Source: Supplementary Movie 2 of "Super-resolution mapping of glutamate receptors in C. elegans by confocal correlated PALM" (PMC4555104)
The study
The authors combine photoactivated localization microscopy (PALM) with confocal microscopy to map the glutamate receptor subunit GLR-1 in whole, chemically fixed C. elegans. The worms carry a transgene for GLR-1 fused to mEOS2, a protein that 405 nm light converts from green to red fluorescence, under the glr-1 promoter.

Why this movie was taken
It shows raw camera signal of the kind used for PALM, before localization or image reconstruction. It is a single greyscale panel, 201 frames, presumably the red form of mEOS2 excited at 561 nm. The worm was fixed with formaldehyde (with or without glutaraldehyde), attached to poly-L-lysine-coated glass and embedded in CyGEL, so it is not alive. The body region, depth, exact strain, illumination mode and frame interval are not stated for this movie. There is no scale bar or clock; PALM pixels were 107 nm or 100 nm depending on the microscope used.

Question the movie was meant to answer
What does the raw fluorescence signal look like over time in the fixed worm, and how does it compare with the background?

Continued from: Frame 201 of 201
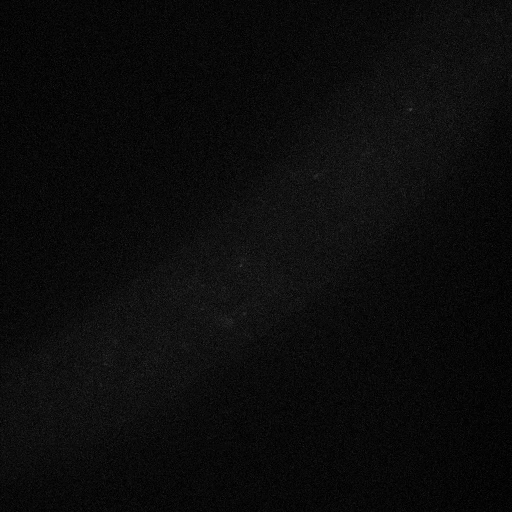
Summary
GLR-1 is a subunit of AMPA-type glutamate receptors. In living worms, command interneurons carry it along ventral-cord neurites and cluster it at synapses. Here formaldehyde has stopped that traffic, so the changes seen are best read as the mEOS2 tag switching: red molecules light, enter dark states, sometimes return, and eventually bleach. At frame 1 only a few weak points stand out from the diffuse body glow. After that, emitters come and go at fixed positions. About four in five emission episodes last a single frame, while a few sites stay on for many: a margin site from 21 to 40, a mid-body site from 52 to 85 and another from 116 to 172. Some sites relight in place, including the pair member dim at 144 and bright at 147, and a sharp point lit at 181 to 182 and again at 186. Lulls near 97, 137, 150 to 156 and 197 alternate with bursts near 142 and 184. Frame-to-frame variation is about what chance switching predicts. The last frames hold about as many points as the first, so the red tags were not exhausted. No continuous neurite appeared.

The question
The movie answers this partly. The raw signal is sparse: about 11 distinct points per frame on average, from 4 at frame 97 to 22 at frame 184, superimposed on a diffuse body glow that stays within a few per cent. A typical distinct point rises above its surroundings by about twice the level of the glow, and the brightest twentieth by five times or more, as at 45 and 142; frames such as 114 hold only weak ones. These ratios come from display grey levels and count only points that clear the noise. The glow persists when few tags are lit, so it is mainly background, probably autofluorescence plus out-of-focus light. Clear flashes are nearly all inside the worm, apart from a pinpoint outside it at 53 that looks like a camera event. The movie cannot give on-times in seconds or calibrated signal-to-background values, or prove that each flash is mEOS2, because it lacks timing, intensity calibration and an untagged control.

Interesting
First, emission is concentrated in one mid-body region. About a quarter of all detections fall in under a tenth of the body area, throughout the movie. Averaging the frames arranges many of the most reused sites around an oval, roughly 9 by 6 micrometres if pixels are about 0.1 micrometre. The site seen at 47, 114, 147 and 201 lies on it. The body is only about 13 to 16 micrometres wide on the same scale, so this is probably a small larva. Another movie of the same study shows labelled head neurons and neurites around an open centre, so a group of GLR-1 neurons is a candidate, but autofluorescence outlining another organ could do the same. I am confident of the concentration, not of its identity. Overlaying the green confocal image, with untagged fixed worms as a control, would test this.

Second, points briefly form rows parallel to the body axis near 22 and 179. These might be receptors along a nerve cord, but adding up all frames gives no line of points along either margin, so chance or body-wall autofluorescence is likelier; confidence in a cord is low. Summing localizations over a longer recording and overlaying the confocal image would help.

Third, some sites change gradually, rising from 64 to 71 or fading from 123 to 127, whereas the margin site lit from 21 to 40 keeps one level and then stops within a frame or two. The first kind could mean several tags in one cluster and the second a single molecule, although blinking within exposures or defocus could mimic either; confidence is low to moderate. Step analysis of raw intensities, compared with isolated mEOS2 molecules, would distinguish these.

